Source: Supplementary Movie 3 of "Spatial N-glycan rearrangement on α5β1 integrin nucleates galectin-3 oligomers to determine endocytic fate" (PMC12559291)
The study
The authors ask how the conformation of α5β1 integrin, a cell adhesion glycoprotein, and the glycan-binding protein galectin-3 relate to the route by which the integrin enters cells. They use antibodies that recognise either the inactive bent-closed or the active ligand-bound form.

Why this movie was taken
It follows the inactive form, labelled with the antibody mAb13-Cy3, in living human RPE-1 cells genome-edited to carry GFP-tagged AP2, a clathrin pathway adaptor. A companion movie shows the active form (antibody 9EG7). Cells were dipped in antibody for 2 min at room temperature, washed and imaged at 27 °C by lattice light sheet microscopy. Single 3D-rendered view: AP2 is green; the red signal is presumably mAb13-Cy3 (not stated directly). Where analysis overlays appear, spheres mark detections, red for AP2-negative and yellow for AP2-positive; white lines are tracks. Each volume has 60 planes, taken in 1.56 s; the printed clock runs from 0:00:00 to 0:02:02. Scale bar 10 µm. Caption text covers part of the opening view.

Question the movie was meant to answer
How do mAb13-labelled structures move over time, and to what extent do they coincide with AP2?

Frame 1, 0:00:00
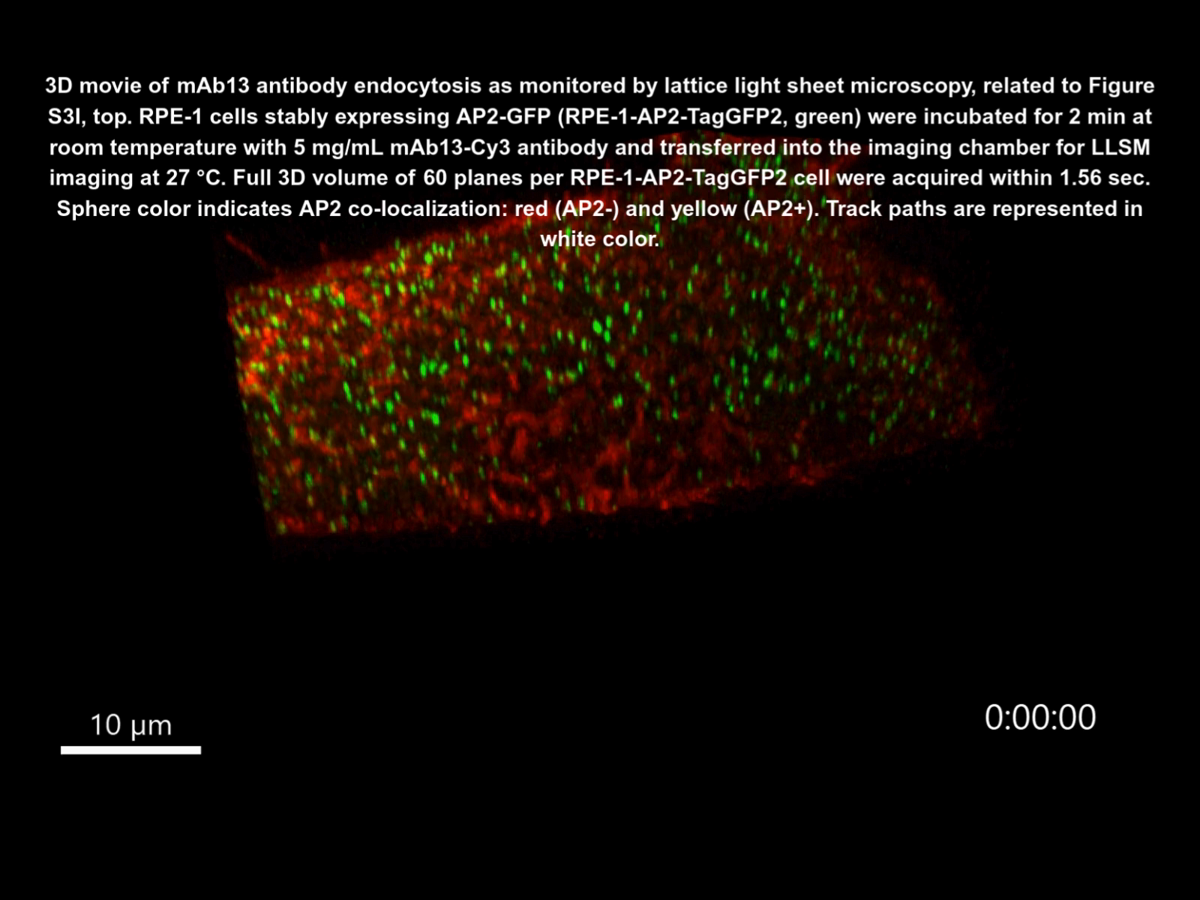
The flat RPE-1 cell grips its matrix through α5β1 integrin, a fibronectin receptor that it continually takes in and recycles. The integrin switches between a bent-closed inactive form, which mAb13 recognises, and an extended ligand-bound form. In the clathrin route, known from other work, AP2 binds PIP2 and cargo tails at the plasma membrane and recruits clathrin; the pit usually matures over tens of seconds to a minute or two, and AP2 leaves around the time the vesicle uncoats. Cargo can also enter without AP2, for example through galectin-3-driven membrane bending, so the experiment asks whether inactive integrin travels with AP2 or apart from it.

At this moment, shortly after the antibody pulse, the cell carries many discrete AP2 puncta, probably clathrin-coated pits at different stages. The mAb13 signal (presumed) is spread far more widely: it follows the cell margin and a thin protrusion, probably a filopodium or retraction fibre, and forms patches and curved ribbons that may be membrane folds or tubules. Most of this integrin is therefore probably still at the surface. A few AP2 puncta overlap mAb13, but with both so dense, chance overlap is likely, and a single time point cannot show uptake.

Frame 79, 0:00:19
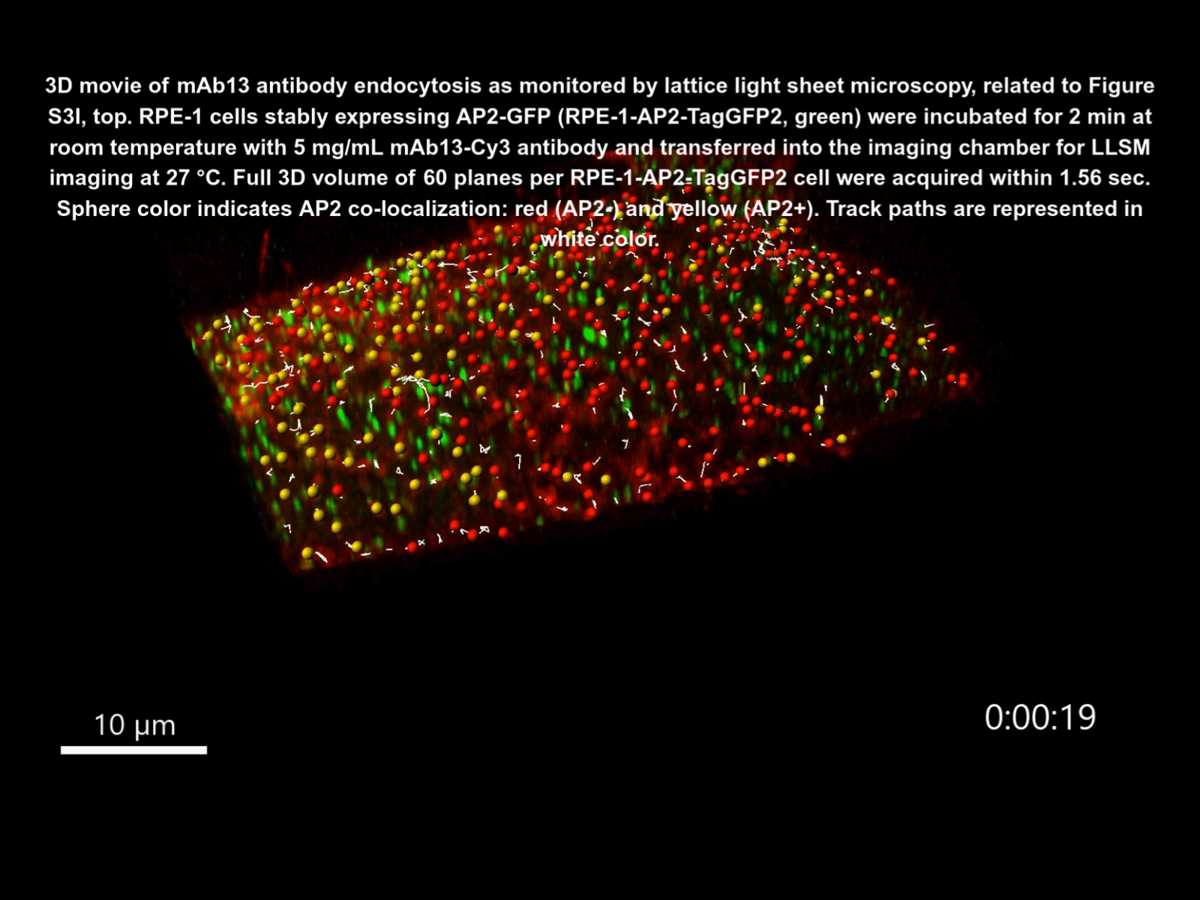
Inactive α5β1 appears to sit in two kinds of structure at once, some with AP2 and many without. The detections now overlaid, presumably mAb13 puncta, include an AP2-positive minority of about 31%, more than the "few" overlaps I noted by eye. These are commonest toward the broad end of the imaged cell and along one margin, while AP2-negative structures dominate the middle and tapering end. Coated pits may be capturing integrin more often in that broad region, but denser label there would also raise chance overlap.

Most tracks are short and tangled, as expected for integrin confined in pits or membrane patches. A few run about 2–3 µm and curve, perhaps carriers moving along microtubules or integrin sliding along a membrane fold; neither proves internalisation.

The curved mAb13 ribbons persist through the first 13 s, too stable for small vesicles, but they gradually change shape, as flexible membrane folds would. The mAb13-labelled protrusion also swings from a slant to nearly upright between about 0:03 and 0:06, too abruptly for the slow turning of the view. It is therefore more likely a free filopodium-like extension than a retraction fibre fixed to the matrix. The mAb13 dimming coincides with the overlay, so it is probably a display change, not integrin loss.

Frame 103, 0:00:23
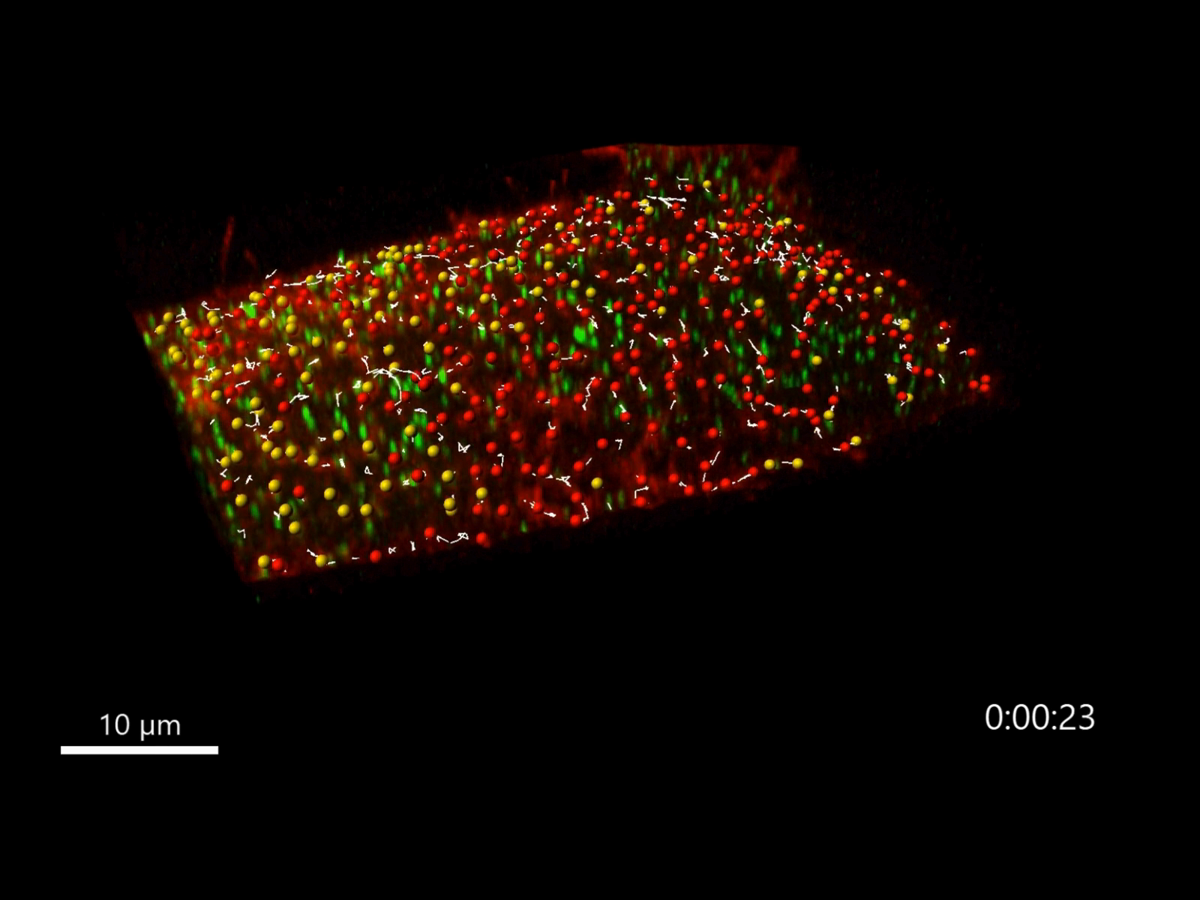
Over these four seconds, inactive α5β1 stays divided between AP2-positive and AP2-negative structures, with the same regional bias. That is expected, because four seconds is only a small part of a typical coated pit's lifetime. The brighter AP2 clusters persist, and I see no clear mAb13 structure losing AP2, as might happen at uncoating. The thin protrusion also keeps its mAb13 label without obvious change.

The paths are more informative. Near the broad end, the curved track, which was already branched, gains a strand of about 1 µm, while another grows from about 1 to 2 µm toward a cluster of AP2-negative detections. This could mean several carriers sharing a microtubule route or neighbouring puncta being linked as one. Along the adjacent margin, a path about 4–5 µm long appears within roughly a second. That is fast for motor transport, so it may be a newly displayed or mislinked track.

One correction: the broad end and one long side are so straight that they are probably limits of the imaged volume, so detections there may not describe a true cell edge.

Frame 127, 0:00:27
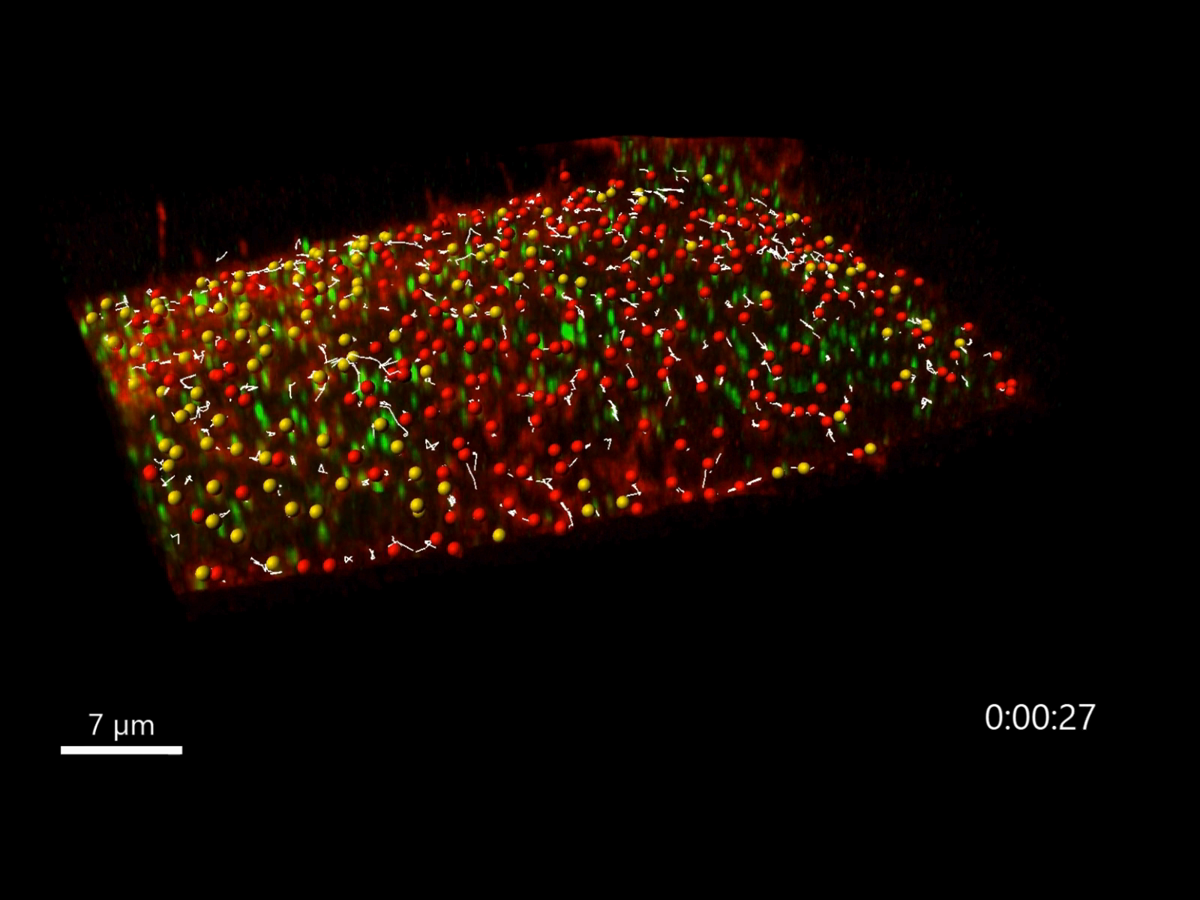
Inactive α5β1 remains divided between structures held in place and a few that appear to travel. Near the straight broad end, a recognisable group of AP2-positive puncta keeps its spacing for the full four seconds, as coated pits anchored in the plasma membrane would. AP2-negative detections hold position just as well, however, at about three-quarters in each class. Staying put is therefore not a mark of pits, and surface patches or folds anchored to the cortex would do the same. The scale changes as the view zooms and turns, so the overall shift is not cell movement.

Below the branching tangle, beside bright AP2 clusters, a second curved path appears within about a second and then extends modestly to about 2–3 µm. It could record a carrier moving beneath the membrane or integrin sliding along it. The bright clusters slide together against the detections as the view turns, so they probably lie at another depth, and their nearness does not show that the integrin left a pit. The long margin path shows no comparable further extension, which fits sudden display or mislinking better than sustained fast transport. Some AP2-negative detections come and go, too briefly to count as uptake or uncoating.

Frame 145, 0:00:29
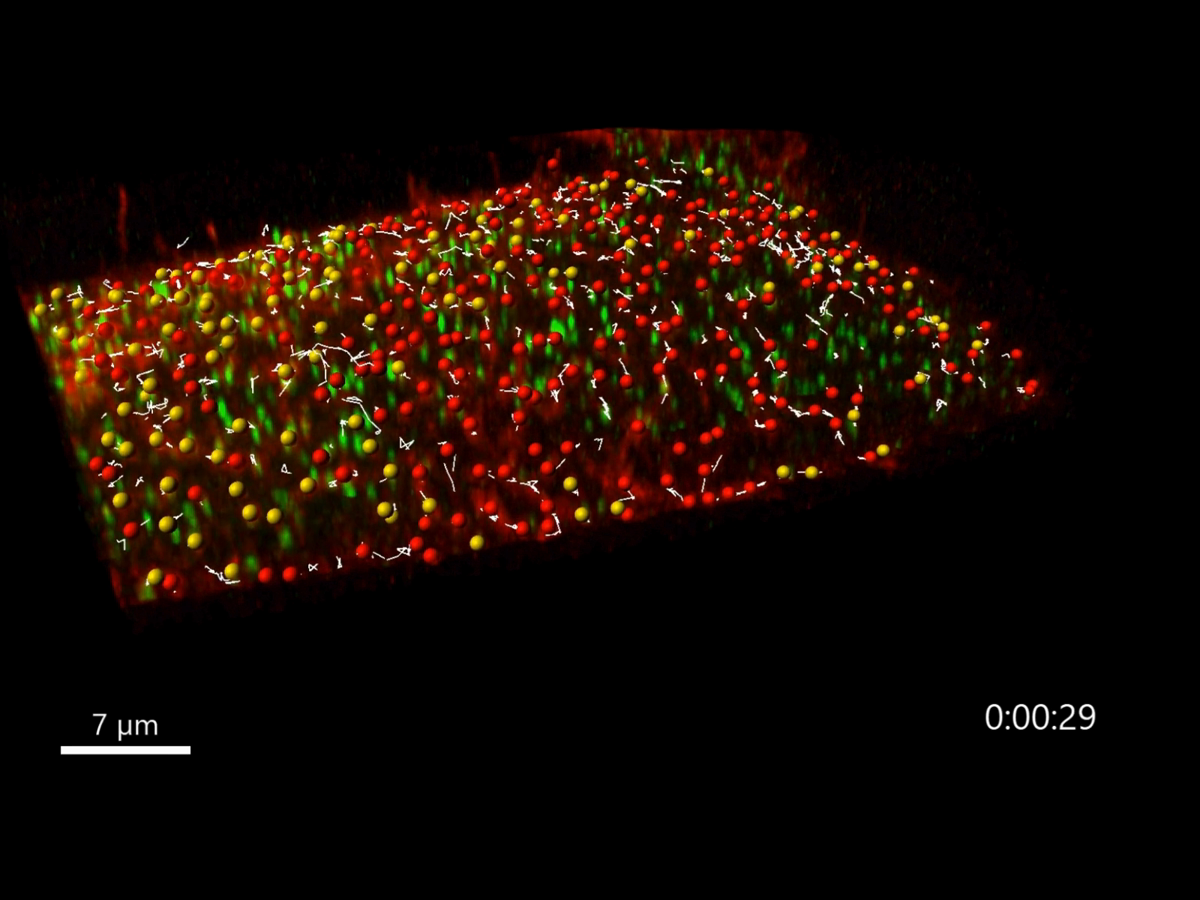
Inactive α5β1 changes only in detail here, as expected because one volume takes 1.56 s and the cell has been sampled only about once more. Structures of both classes near the broad end mostly keep their spacing, about 80% of the AP2-positive and 90% of the AP2-negative ones, which fits integrin confined in the membrane whether or not a coated pit holds it. There, one AP2-positive detection seems to be replaced by an AP2-negative neighbour. AP2 loss at uncoating is possible, but a brief loss of detection beside a second integrin punctum is as likely.

The path beside bright AP2 clusters gains a side strand at its upper end. This weakens my reading of one carrier on a steady run: integrin may be reversing direction, or neighbouring puncta may be linked together. Toward the tapering end, another bent path of about 2 µm appears in a single step. If real, the integrin moved at roughly 1 µm/s, within the range of microtubule motors elsewhere, but one step cannot distinguish transport from mislinking.

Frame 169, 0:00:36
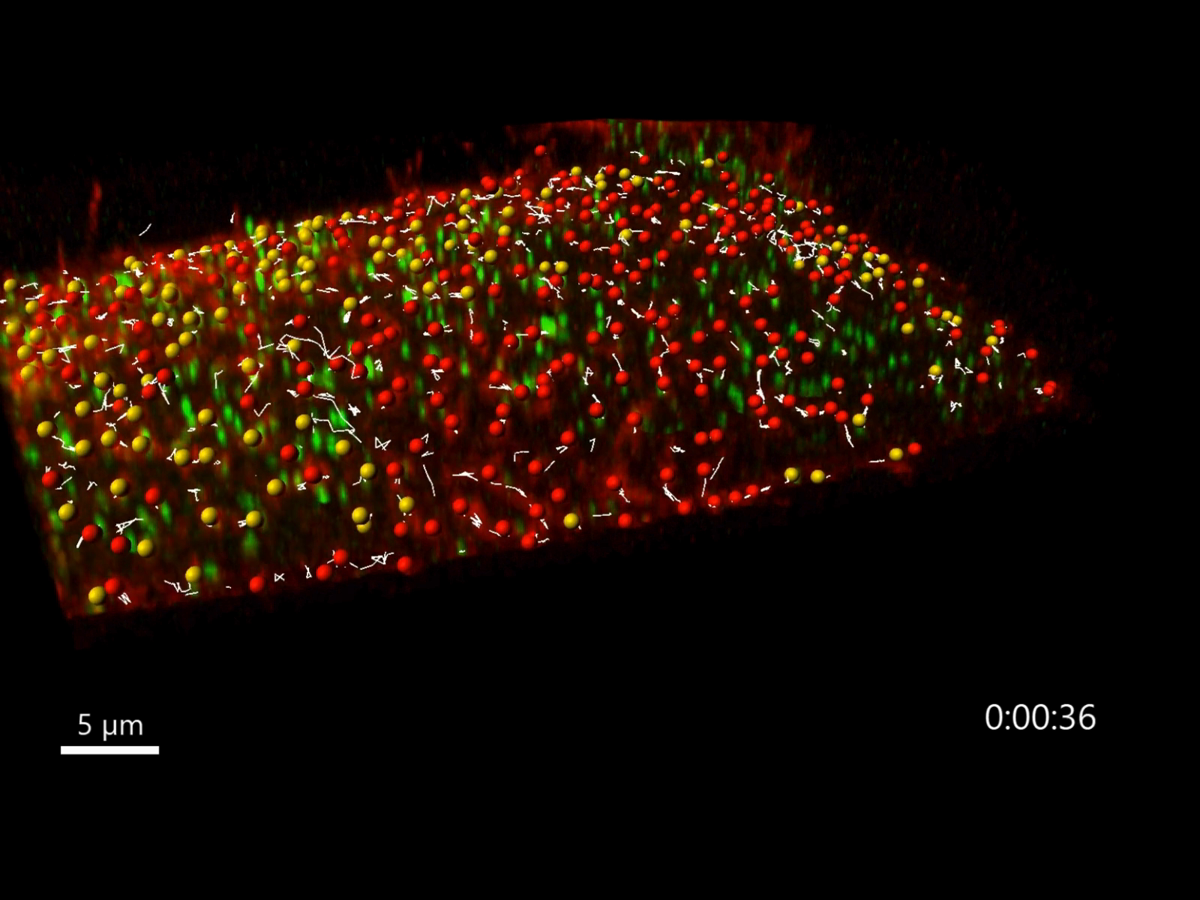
Inactive α5β1 beside the bright AP2 clusters now looks less like cargo on a directed run. Over these seven seconds its path bends back sharply and forms a rough loop about 2–3 µm across. The integrin could be wandering laterally in the membrane, or separate puncta could be linked into one track. Either fits better than my earlier idea of a carrier following one route.

The neighbouring branching tangle also changes. It gains a side strand of about 1.5 µm, its far arm grows by roughly 1 µm with an AP2-negative detection at the tip, and its older curved arm and near strands thin out or vanish. Loss of the old strands probably reflects display of only recent positions. The growing arm is slow enough for lateral drift, a carrier or a changing membrane fold detected at successive points.

Many AP2-positive structures at the broad end still hold their spacing, about 72%, compared with 61% of AP2-negative ones there. Anchored pits would do this, but the difference is small. Near the corner, one AP2-positive detection disappears and an AP2-negative one appears beside its old track. AP2 loss is possible, but the offset and dense neighbours make a switch between structures as likely, so uptake remains unproven.

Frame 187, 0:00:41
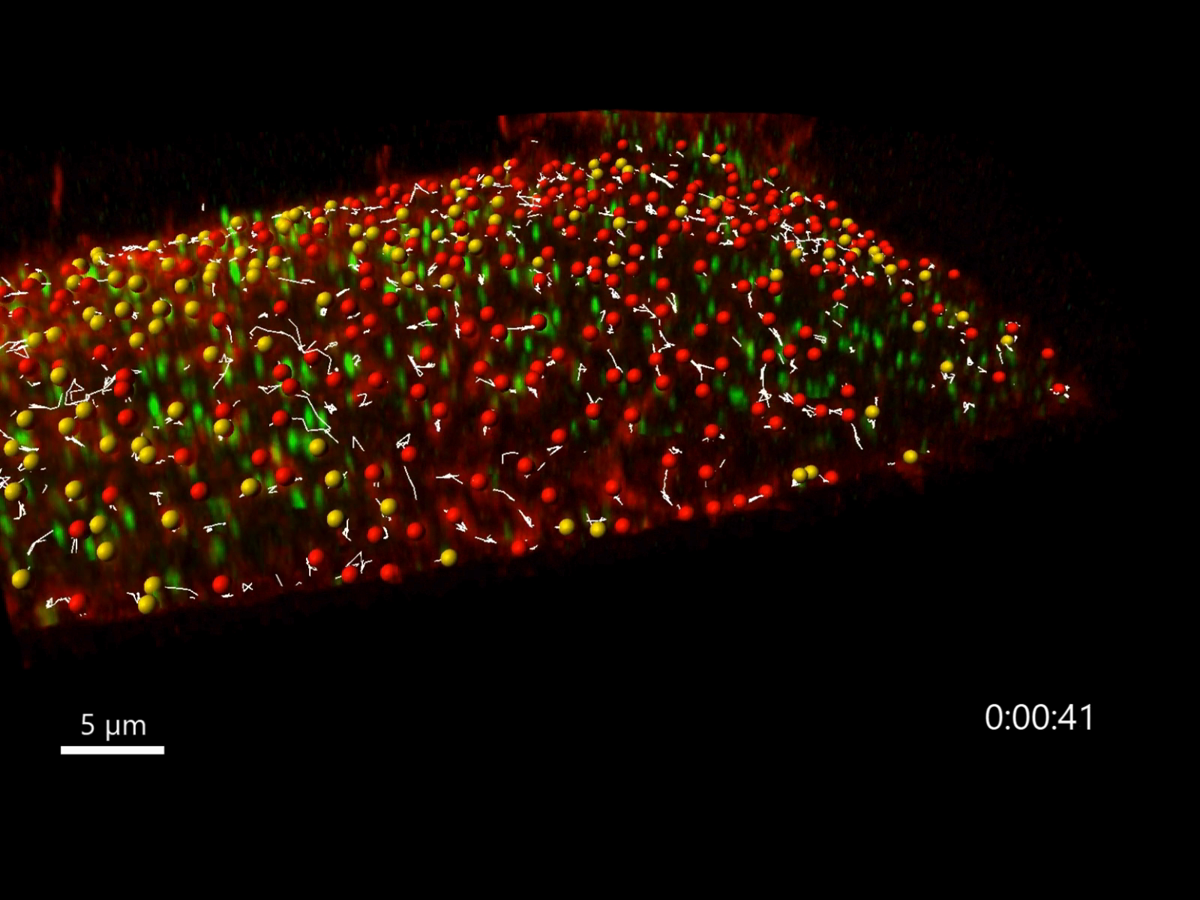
Inactive α5β1 near the broad end gives another burst of apparent movement. Between 0:37 and 0:39 a branched path about 4 µm long appears among detections of both classes; by 0:41 it reaches 1–1.5 µm further toward the broad end and has gained a small closed loop. Extension at under 1 µm/s is within the range of motor-driven carriers elsewhere, but the sudden start and the loop fit several puncta linked into one track just as well. The older loop and branching tangle hardly change, so they probably record past positions.

Most nearby AP2-positive structures keep their spacing, as anchored pits would. One member of a close AP2-positive pair goes undetected at 0:37, then an AP2-negative detection appears in its place at 0:39 and remains close by at 0:41, roughly half a micrometre off. This is a better candidate for AP2 loss than the earlier ones, consistent with uncoating, but the gap means a different integrin structure may have replaced it.

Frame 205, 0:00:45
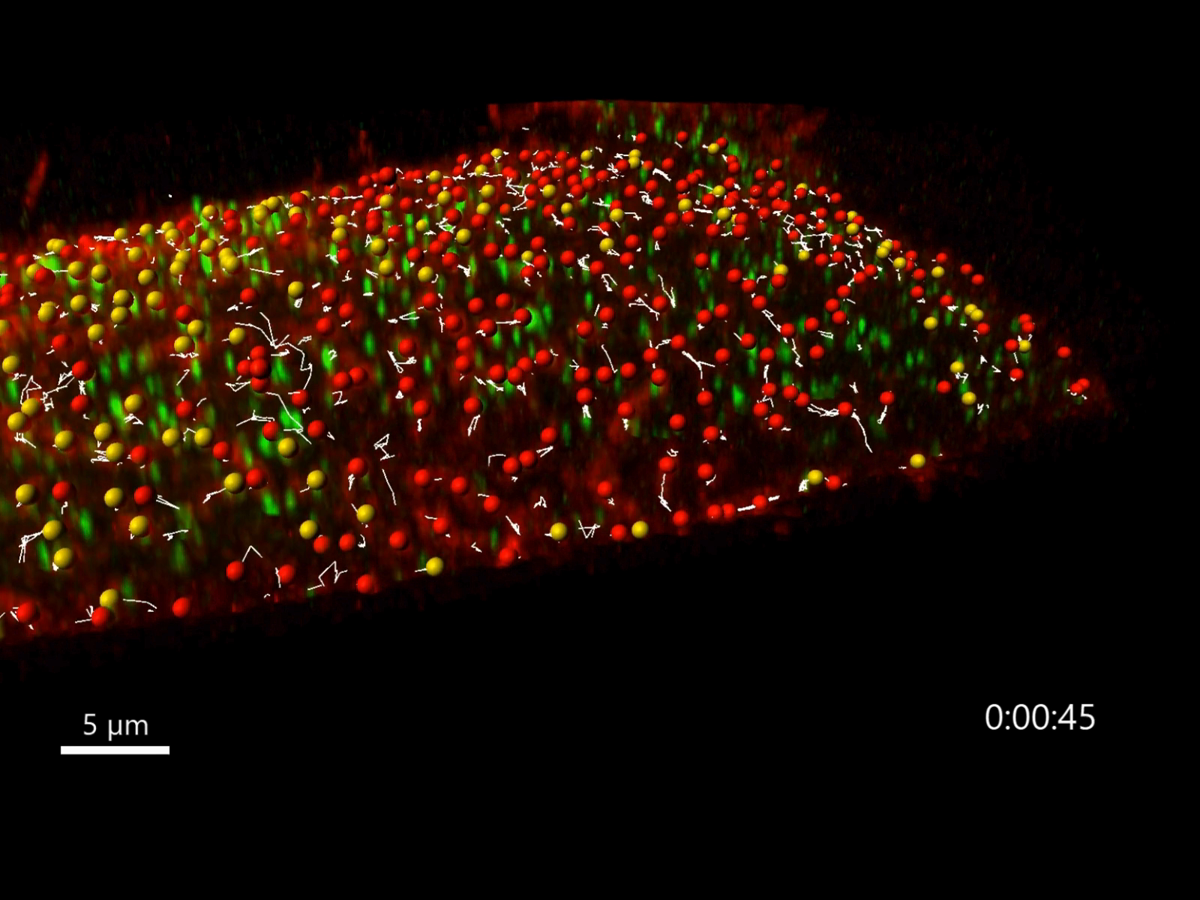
Inactive α5β1 without AP2 is the less settled population near the broad end over these four seconds, where about 64% of AP2-negative detections keep their place against 80% of AP2-positive ones, as anchored coated pits would favour. Across the whole view the two classes hold equally well, so this is a local difference. Between the branching tangle and the older looped path, scattered AP2-negative detections give way to a tight group of four at 0:45. Integrin may be gathering there, or one elongated patch or tubule may be detected as several puncta. The second reading gains weight beside the newer closed loop, where a row of four AP2-negative detections at 0:44 is down to about two one volume later, too quickly to show assembly or uptake.

The newer branched path, its loop and the older tangles hardly change, so the burst before 0:41 did not become sustained transport, which further favours mislinking.

Farther toward the straight long edge, a new AP2-positive detection appears by 0:42 and persists to 0:45 near a steady AP2-positive neighbour. A pit may have captured integrin, but a punctum crossing the detection threshold would look the same.

